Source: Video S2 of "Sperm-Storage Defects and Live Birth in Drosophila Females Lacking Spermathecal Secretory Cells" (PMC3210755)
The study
The authors genetically kill the spermathecal secretory cells (SSC), large gland cells lining the caps of the paired spermathecae of female Drosophila melanogaster, before or after mating, and examine sperm storage and egg laying.

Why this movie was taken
It shows the seminal receptacle, the long tubular sperm-storage organ, of an experimental (SSC-ablated) female 5 days after mating; a companion movie shows a control female. The exact genotype is not given with the movie; it is probably the pre-mating ablation, in which Send1-GAL4 drives the cell-death protein Hid-Ala5. The mate was presumably a protamine-GFP male, whose sperm heads are green; tails are not labelled. Grey is transmitted light. No red SSC reporter signal is evident in the two frames seen. The reproductive tract was dissected into Grace's medium and filmed in a single confocal plane (spinning disk, 10x objective) at 10 frames per second; 160 frames would be about 16 s if none were dropped. Single panel, no printed clock or scale bar.

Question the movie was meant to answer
Where are the labelled sperm heads in the seminal receptacle of this female, and how do they behave over time?

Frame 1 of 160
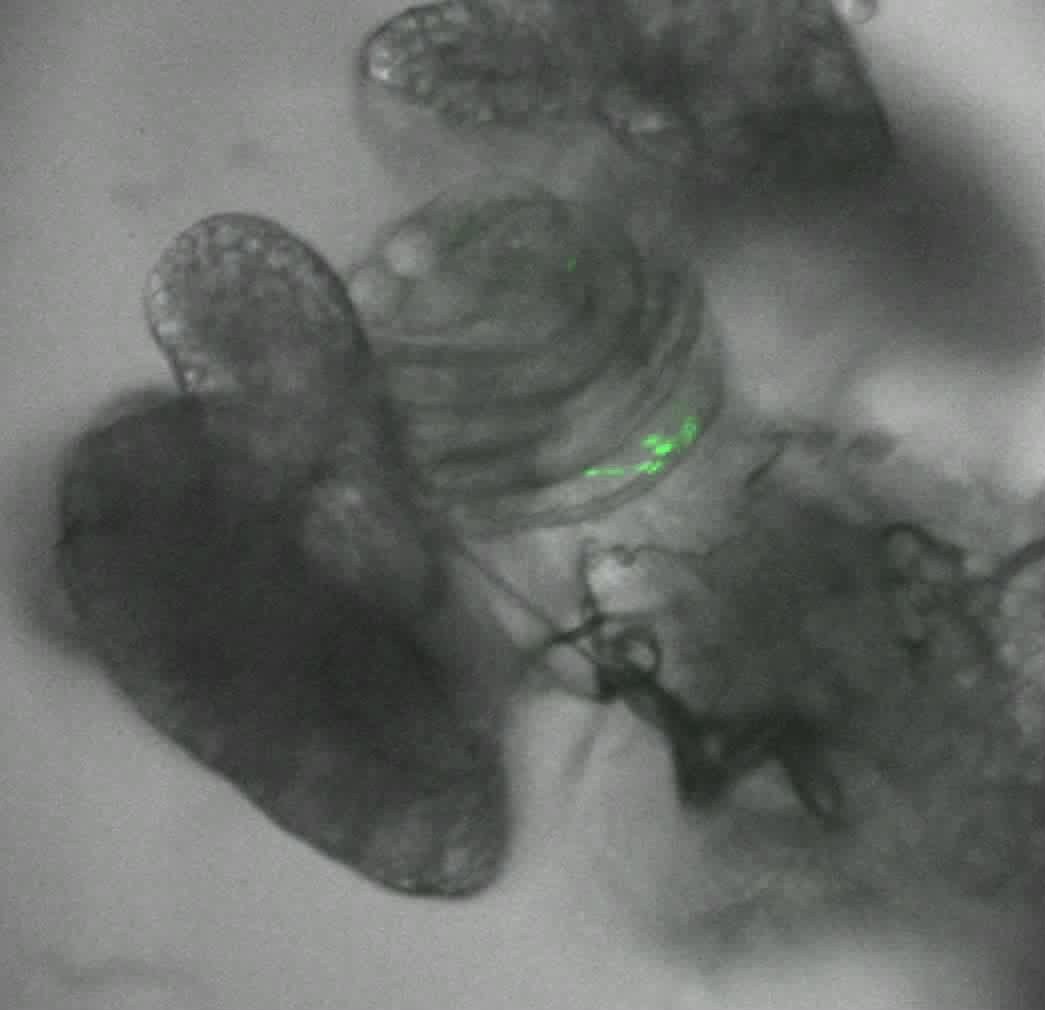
The seminal receptacle is the female fly's long, blind-ended sperm store, a narrow tube folded into a compact coil whose stacked loops are visible here in transmitted light. It opens into the front of the uterus, and sperm normally enter soon after mating, stay motile in the lumen and are released in small numbers to fertilise passing eggs. Protamine-GFP packages the paternal DNA, so it marks only the short needle-like heads; each tail, nearly 2 mm long in this species, is invisible and may fill loops that look empty.

The ablated gland cells belong to the spermathecae, not to this tube. The experiment therefore asks whether their secretions act at a distance, supporting sperm that are stored elsewhere in the tract.

Five days after mating, this female still holds sperm, but the heads in this plane are bunched in one stretch of an outer loop, with only a faint speck deeper in the coil. Some heads lie along the tube's axis and others overlap in a clump, so they are not spread through the visible loops. Heads above or below the focal plane would be missed, and sperm use during egg laying could also thin the store. One frame cannot show whether these sperm are swimming, so motility is the next thing to test.

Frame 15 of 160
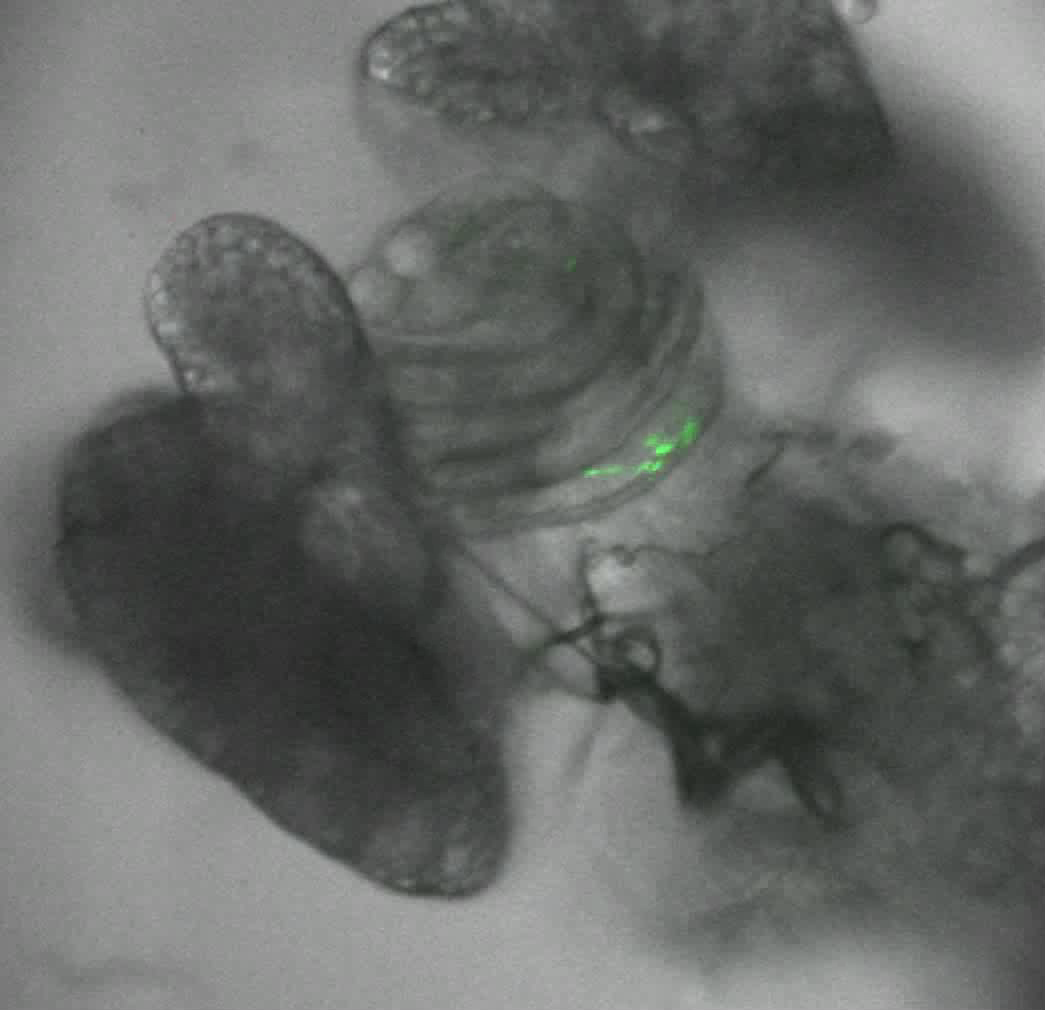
The stored sperm are making no detectable progress along the seminal receptacle: over about 1.4 s, if no frames were dropped, the protamine-GFP heads keep their places, both those lying along the tube's axis and those in the clump. The isolated speck deeper in the coil also stays put, and slight changes in the heads' outlines are no larger than compression flicker.

In the companion control female, filmed in the same format, heads in several loops shift and regroup within half a second. This stillness therefore points toward lost or strongly reduced motility. That fits other work, in which sperm stored here without female gland secretions are poorly motile [PMC3628084]. It does not show death: the sperm could be pausing, or their unlabelled tails could beat weakly without moving the heads, and harm to this one preparation is possible.

No contraction is carrying the heads along. The wall itself cannot be judged, because the transmitted-light image never changes beyond compression noise and may be a still. A longer stretch will help rule out a brief pause.

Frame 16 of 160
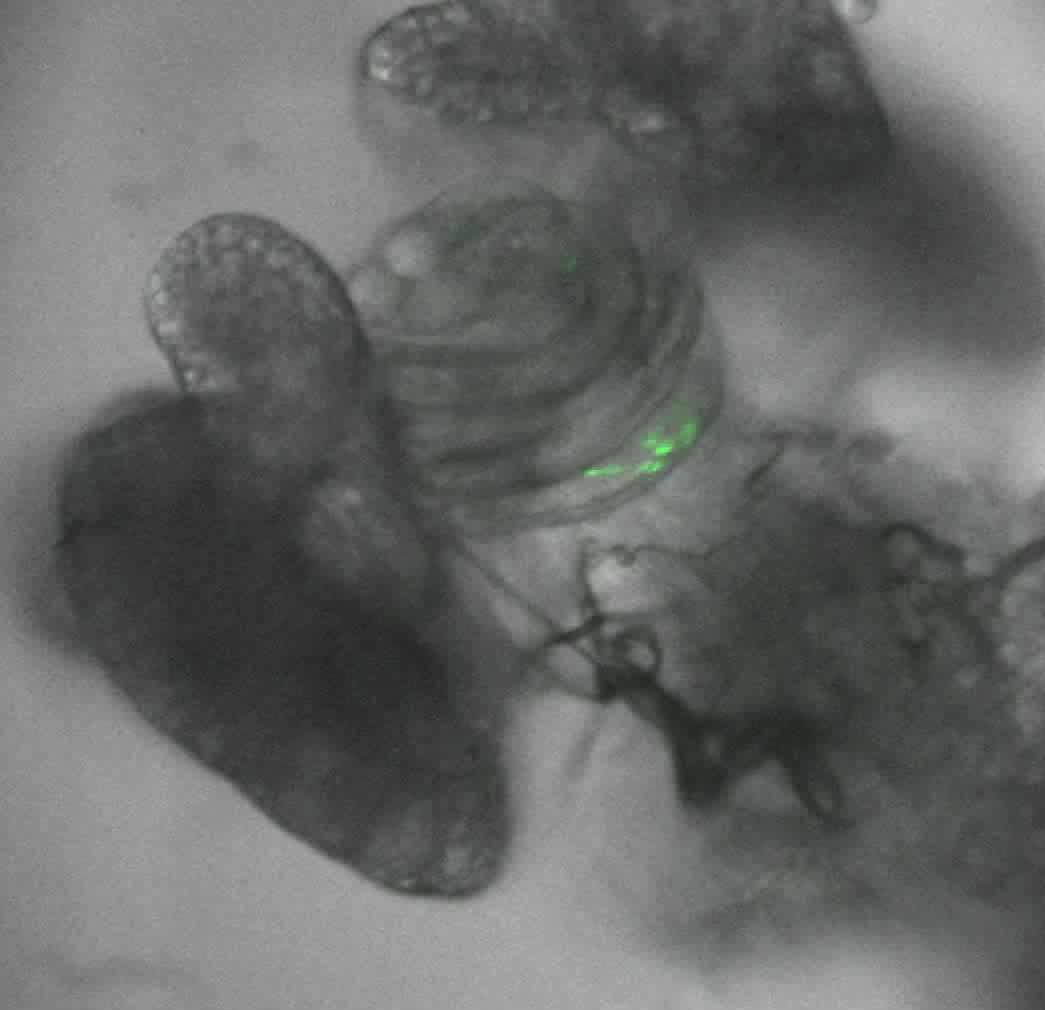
The stored sperm do not visibly change over this single step, about 0.1 s at the stated frame rate. The protamine-GFP heads in the outer loop hold the same places and orientations, and the deeper speck stays put. The clump's edge looks slightly different, but the change is blocky and no larger than compression flicker, so I would not read it as heads swaying.

So short an interval adds little to the case for reduced motility, because even a slowly swimming sperm might move its head too little to resolve at this magnification. It does show that no head made a fast jerk here, and that neither wall contraction nor fluid flow was displacing the group. Poor motility, probably from the loss of spermathecal secretions, remains a guess, and a brief pause or dissection damage is still possible.

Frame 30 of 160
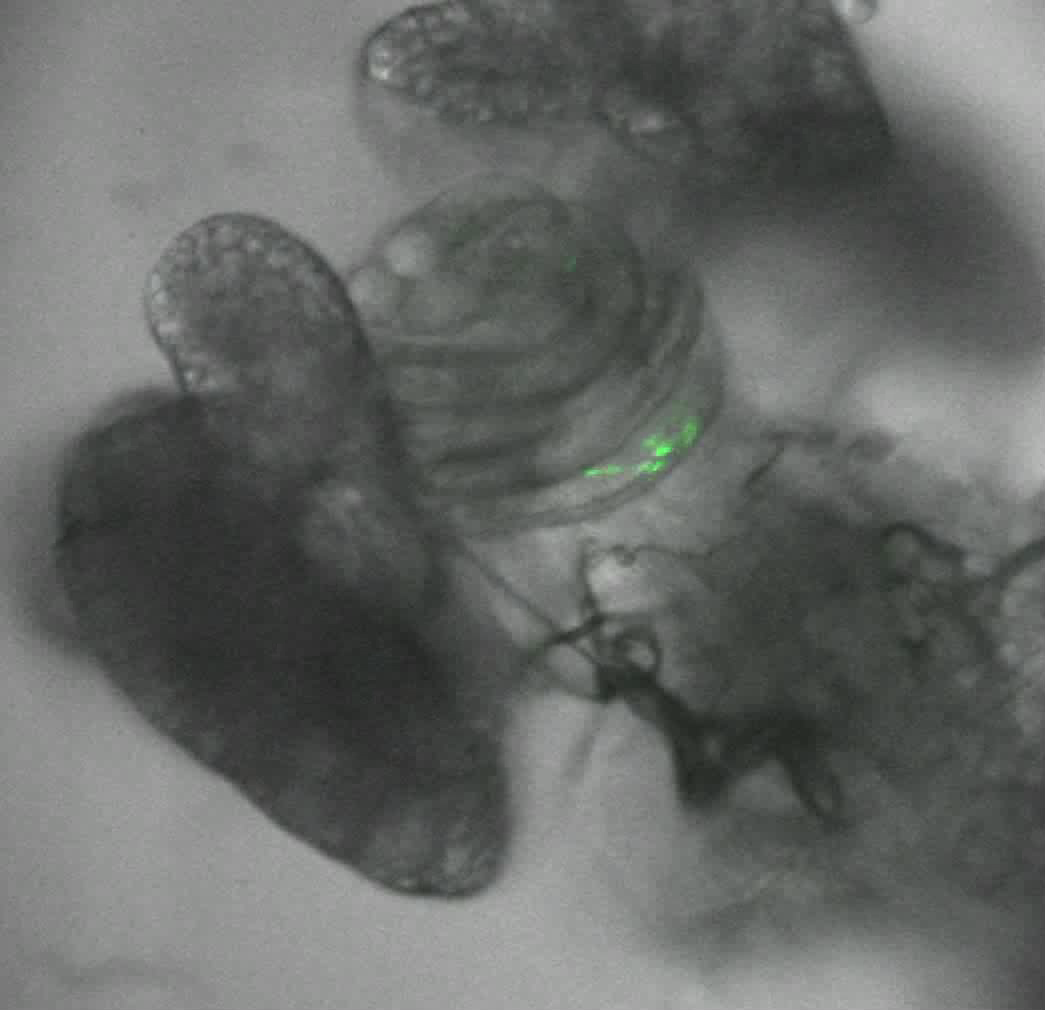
The stored sperm stay in place in the seminal receptacle for another 1.4 s or so, bringing the still stretch to nearly 3 s if no frames were dropped. The protamine-GFP heads along the outer loop and in the clump neither advance nor swing out and back, and the deeper speck does not travel; small differences in outline remain within compression flicker.

This weakens the brief-pause explanation, because sperm that swim independently would be unlikely to pause together for this long. A shared cause is more likely: probably a lumen that no longer supports motility once the spermathecal secretions are gone, or damage to this dissection. Sperm in the companion control keep moving, so dissection does not always stop them. Weak tail beating that leaves the heads in place is still possible.

Nothing carries the group toward the uterus over this interval, whether swimming, flow or muscle.

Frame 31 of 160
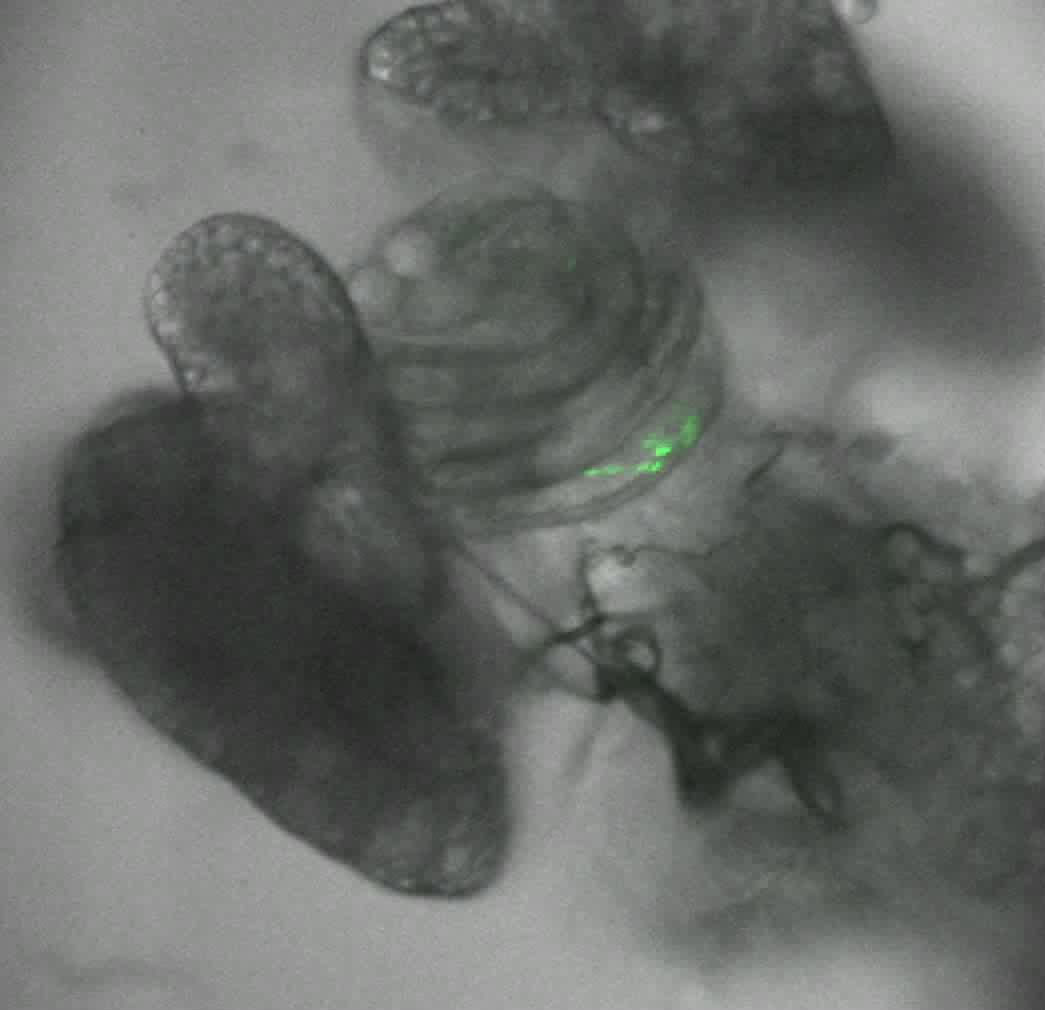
The stored sperm do not visibly move over this step of about 0.1 s. The protamine-GFP heads keep their places and orientations along the outer loop and in the clump, and the deeper speck remains. The heads' edges look blockier throughout, which is a compression change and not swaying.

The step adds almost nothing to the 3 s or so of stillness already seen, so poor motility after loss of the spermathecal secretions is still only the probable reading. I would soften my last argument against a shared pause: these tails are nearly 2 mm long and share a narrow lumen, so the sperm may not act independently. Entangled or jammed tails could hold the heads together even if some were still beating weakly, and the unlabelled tails leave that untested.

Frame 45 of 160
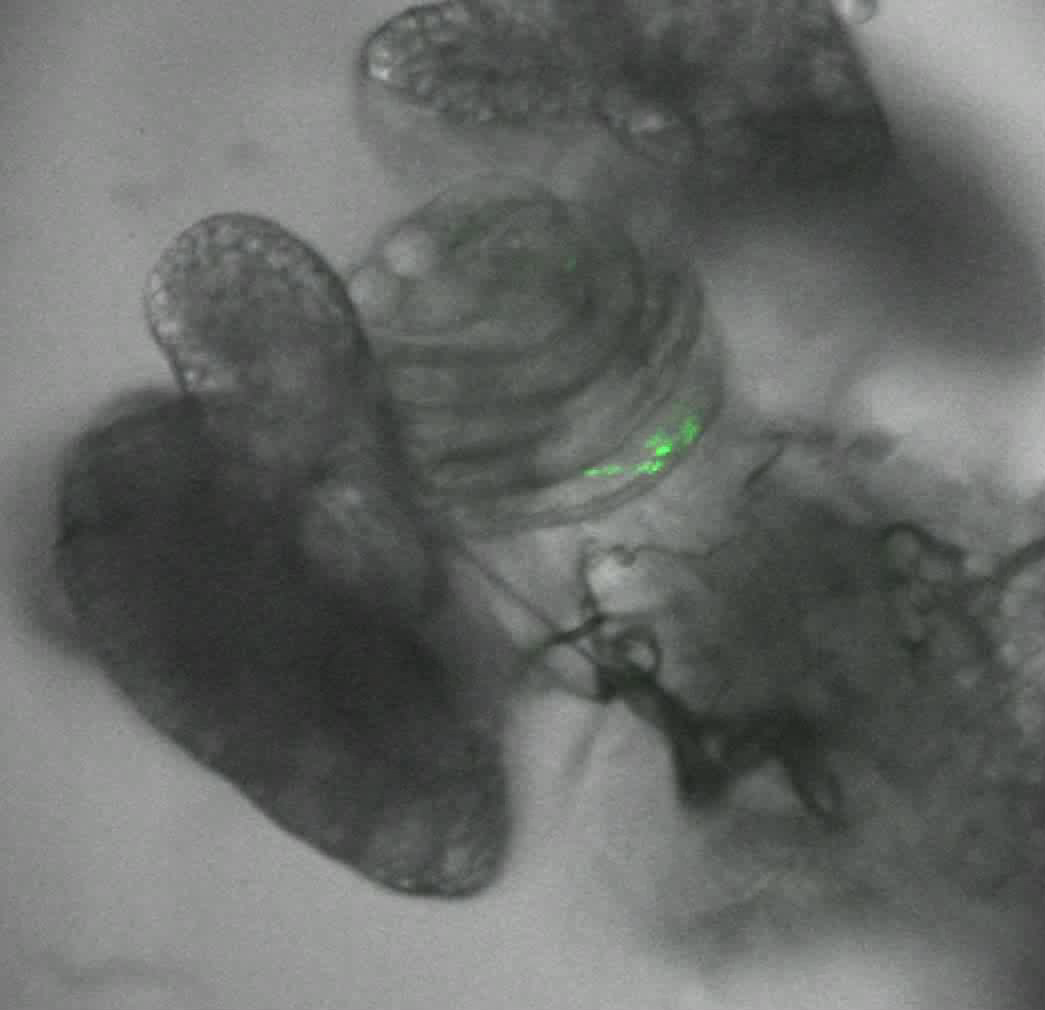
The stored sperm still make no progress along the seminal receptacle, which extends the stillness to about 4.4 s if no frames were dropped. Through this interval the protamine-GFP heads keep their order and spacing along the outer loop, and neither the clump nor the deeper speck makes an excursion and returns. The heads look crisper at the end, which could come from image detail building up between compression refreshes and does not show that they have separated.

A coordinated pause becomes a little less likely, while poor motility, probably from losing spermathecal secretions, and jammed tails both remain open. No tissue movement carries the heads, but the state of the receptacle's muscle cannot be read, because the transmitted-light image may be a still. A generally harmed preparation is also possible, though the moving sperm of the companion control make dissection alone a less likely cause.

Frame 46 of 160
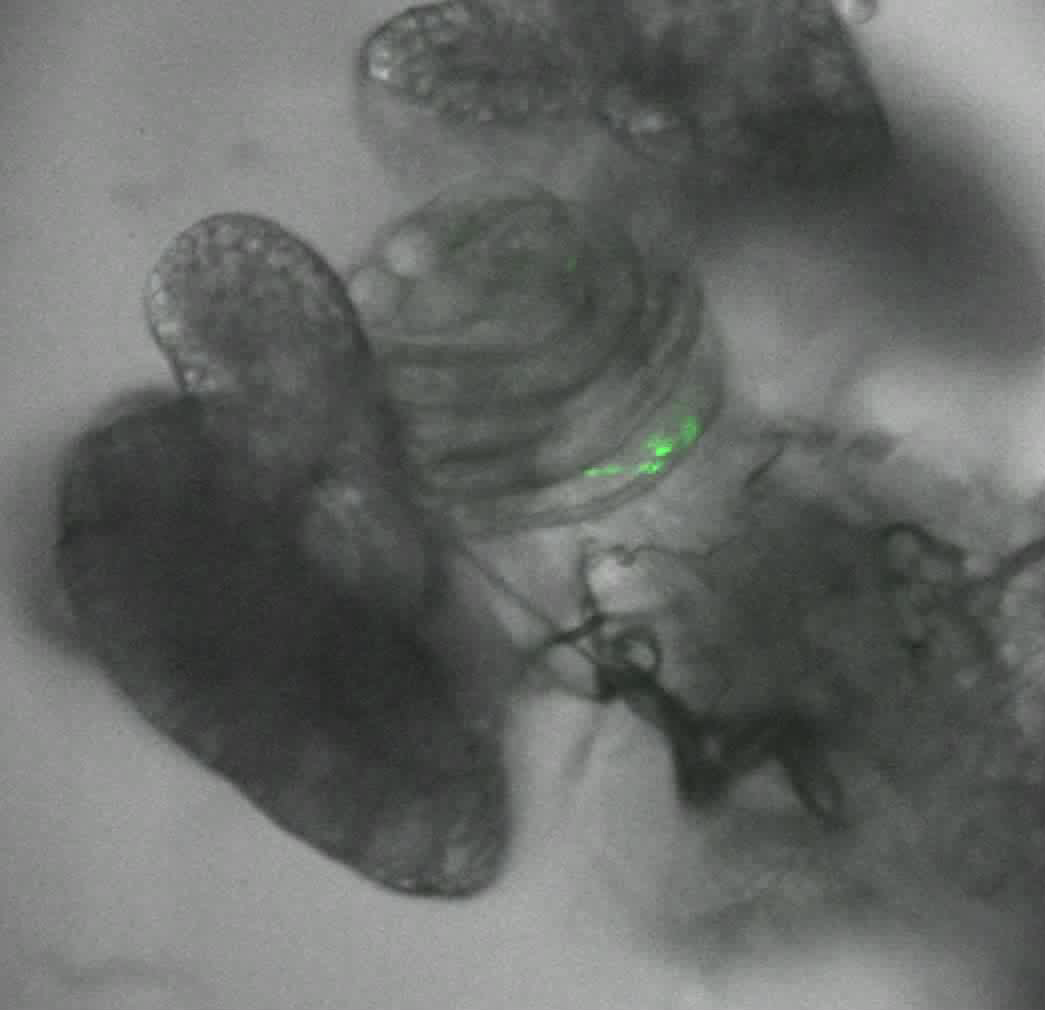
The stored sperm do not visibly move over this step of about 0.1 s. The protamine-GFP heads keep their order along the outer loop, the deeper speck stays put, and small differences in the clump's outline are compression changes, since they come with no shift of any head along or across the tube.

The heads are not pushed as a group either, so no contraction or flow is displacing the store. So short a step neither strengthens nor weakens the earlier readings: sperm that have lost motility, probably for want of spermathecal secretions, tails jammed together in the narrow tube, or harm from dissection. It adds only that the heads made no sudden jerk as the stillness passed about 4.5 s, if no frames were dropped.

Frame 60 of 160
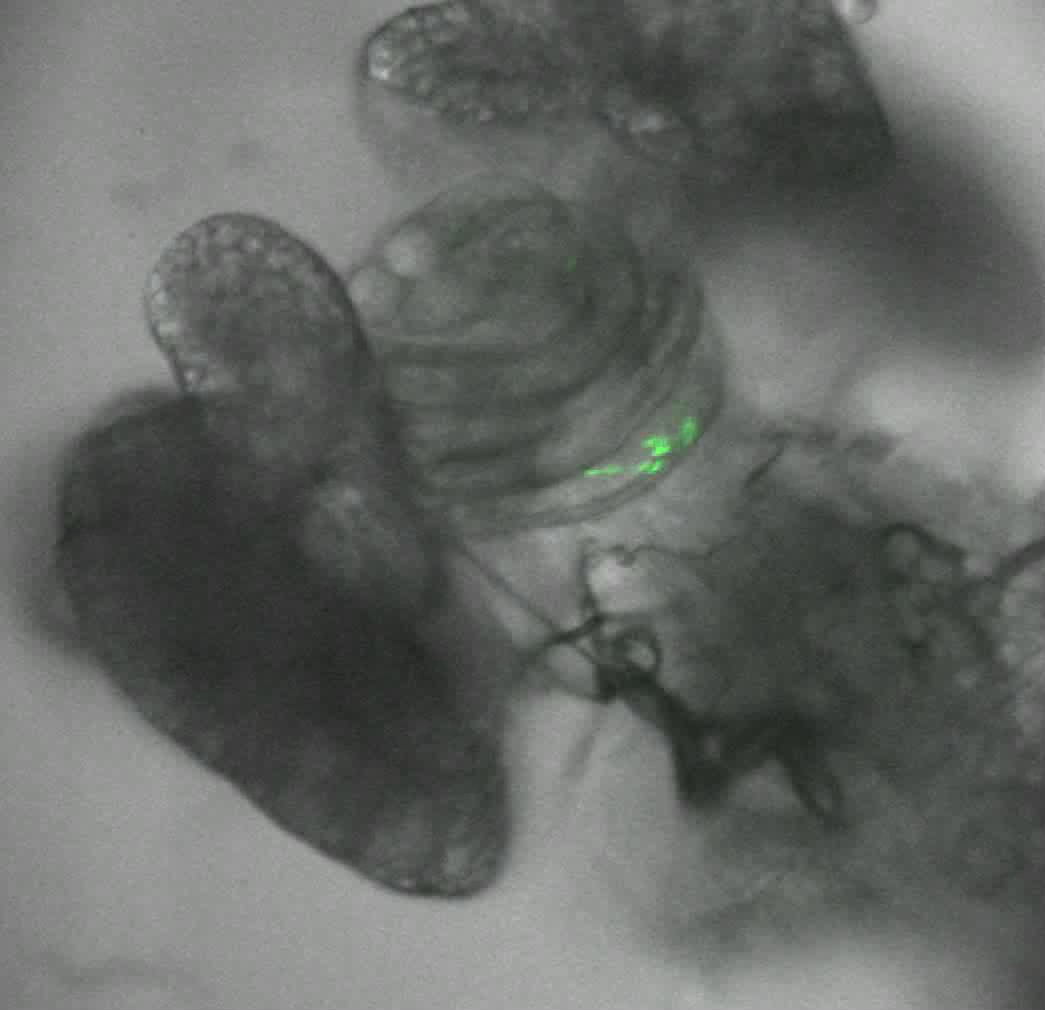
The stored sperm remain in place in the seminal receptacle, taking the stretch without net movement to about 5.9 s if no frames were dropped. The protamine-GFP heads lying along the outer loop keep their positions and angles, the deeper speck stays put, and no head leaves or joins the clump. The clump's innermost head brightens, more than most compression refreshes alter it, but such a head has gained and lost brightness before, so a slight tilt is possible and not demonstrated.

What the interval firmly excludes is travel along the tube. Feeble motion in place is less securely excluded, and weakly beating or entangled tails could still produce it. Poor motility, probably from losing the spermathecal secretions, remains the leading guess, with dissection damage unresolved. No contraction carries the heads, so muscle is not moving the store either.

